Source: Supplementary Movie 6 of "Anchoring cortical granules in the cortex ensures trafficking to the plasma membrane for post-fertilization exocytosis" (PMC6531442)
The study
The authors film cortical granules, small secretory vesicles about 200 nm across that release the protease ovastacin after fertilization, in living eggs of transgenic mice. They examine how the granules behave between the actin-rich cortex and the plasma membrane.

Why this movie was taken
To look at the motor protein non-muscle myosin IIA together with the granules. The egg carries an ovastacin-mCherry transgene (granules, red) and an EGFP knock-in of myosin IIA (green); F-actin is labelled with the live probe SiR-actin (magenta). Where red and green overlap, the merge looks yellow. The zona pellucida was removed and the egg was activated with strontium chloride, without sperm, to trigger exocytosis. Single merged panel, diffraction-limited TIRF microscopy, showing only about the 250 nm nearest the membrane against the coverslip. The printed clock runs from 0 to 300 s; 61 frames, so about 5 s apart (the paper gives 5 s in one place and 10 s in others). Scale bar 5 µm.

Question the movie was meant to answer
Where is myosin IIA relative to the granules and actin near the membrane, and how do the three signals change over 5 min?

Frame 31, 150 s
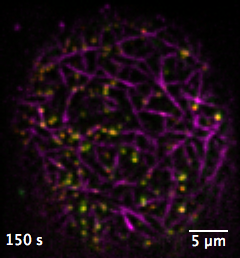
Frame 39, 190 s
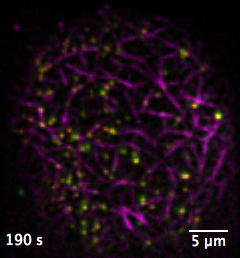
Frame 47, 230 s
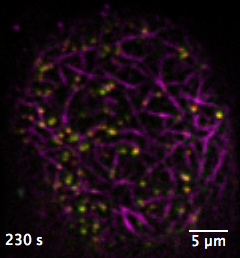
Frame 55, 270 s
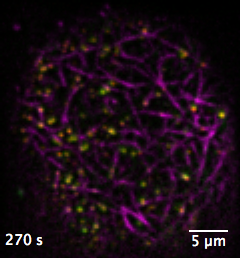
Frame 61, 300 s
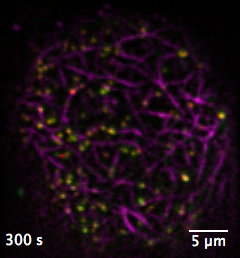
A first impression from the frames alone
Myosin IIA sits on the leading side of a granule before it jumps about 1.3 µm. Seen: the granule's two signals separate with the opposite orientation at 205 s. At 210 and 220 s myosin IIA lies on the side facing the later destination, and at 225 s (earlier note) it is about 0.6 µm ahead. By 230 s both signals overlap again beside the neighbour, near the bundle. Inference: sequential recording of a wobbling granule is the simplest reading and explains the reversal at 205 s. A myosin-rich pole that pulls the granule, or a stretched tether that releases it, would give the same repeated bias just before a jump. The two readings make different predictions, and this bears directly on whether myosin is a passenger or a motor.

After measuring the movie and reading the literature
Myosin's lead over granule is probably camera delay
In one mouse egg the myosin spot seems to run ahead of a secretory granule before it jumps, but its side flips from frame to frame, and over 93 granule steps a lead shows only in the last frame before the step, as expected if the red and green pictures are taken at different moments.

Does myosin IIA pull cortical granules or ride on them? One granule seemed to carry its myosin on the side of its next destination before hopping.

First the limits. Only this movie carries myosin, it shows one egg, and the passages read give no channel order. Two channels cannot separate a true lead of under 5 s from a later green exposure. The focal jump is too long for my track linking, so the group test covers shorter steps; above 6 pixels there are only 13, and two frames before them 7 of 8 offsets led. Simultaneous recording is the missing test.

The hop is real: between 225 and 230 s a bright granule moves 1.4 µm. So is the separation: at 225 s green lies 0.7 µm along the way and almost none remains on red. A steady lead is not: offsets along the jump are -0.9, +1.4, -1.3, +2.3 and +5.5 pixels from 205 to 225 s. The 215 s frame, left out by the first reader, trails.

Among 93 steps above 3 pixels (43 tracks), the four earlier frames average -0.05 pixels (-0.16 to 0.05). Green leads in 42 of 84 one frame earlier, but in 62 of 83 in the frame the step starts from; 1 of 93 leads by over a pixel in all last three frames. A planted pole is recovered. Green is nearer the following red than red is to the following green, by 0.157 px² (0.101-0.222), which favours red first. The green image also shifts bodily against red in x, over 0.3 pixels in 33 of 61 frames, never so in y: separate exposures, I infer.

Some results are less helpful. The positive last frame does not by itself fix the order, since a simulated reverse order gives it too; its asymmetry is clear above 3 pixels but not above 4 or 6. Offset autocorrelation is slightly positive. A first simulation failed after the step; a confined wobble with delay gives the right signs, and no delay gives too little.

I therefore hold to the reader's own simplest reading, a wobbling granule photographed at two moments, at about 85%. The paper shows association and draws myosin on granules, without offsets. Delay between channels is a known problem (PMC3984138), and brief bursts of these granules are known (PMC5187413). What remains is that this granule and its green signal hop together. Whether all green is myosin is untested; red and green brightness correlate at 0.86.

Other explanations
(a) Sustained myosin-rich pole pulling the granule: about 3%. For: +2.3 and +5.5 px at 220 and 225 s; 7/8 two frames before steps >6 px. Against: sides flip at 205 and 215 s; 1/93 steps with three leading frames, pre-step mean -0.05. (b) Stretched tether that releases: about 2%; same objections, no green bridge seen at 225 s. (c) Pole present only in the last <5 s: about 5%; two channels cannot separate a true lead from a later green exposure, and the asymmetry in (3) fits both. Not excluded. (d) Spot swap or mislinking with the neighbour near (133,153): about 3%; the neighbour remains (red 84, 105 at 230-235 s) and brightness transfers with the mover (236 old site, 191 new). (e) Static misregistration or drift: rejected for the focal spot; frame-wise shift is at most 1 px in x and 0.26 in y, while the focal offset is 5.5 px in y. (f) Simultaneous exposure plus localisation noise: about 2%; simulated +0.24 to +0.30, and 5.5 px is far beyond noise. Side question: green may be partly crosstalk; red and green brightness correlate (median 0.86), which myosin loading or depth would also give. Cannot tell.

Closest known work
Nearest opened: PMC3984138 (passages): non-simultaneous two-channel imaging of moving vesicles plus shift between channels disturbs association measures, tested with delays in 5.7 s multiples. Same: class of artefact. Differs: other cells and markers, no step-direction test. PMC5187413 (passages): mouse oocyte granules diffuse bound to actin with brief (<10 s) directed bursts, ascribed to myosin Va or Rab11a vesicles; same fast motion, but before activation, no myosin IIA offset. PMC6531442 (source, opened): association, no offset. Not opened, abstract only: PMC4359923 (myosin II on coats of fused vesicles) and NK-cell granule papers. Left as new: only the measured delay signature in this movie, a caution and not biology.

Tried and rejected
Sustained pole, 1-4 frames before a step: none over 93 steps with planted control; weak above 6 px (13 steps). List of separations >2.5 px (n=59): contaminated by mismatched neighbours, not used; in it green was nearer the next red than the current red in 63% and nearer the previous red in 58%, so it hardly favours an order. Slopes against the adjoining step share a point with the offset and are partly automatic. First simulation failed after the step; confined wobble gives the right signs, though its parameters were chosen, not fitted. Exact delay not estimated. Movie 4 steps >0.7 µm, 1.0% of 798 links, not checked by eye, carry no weight.

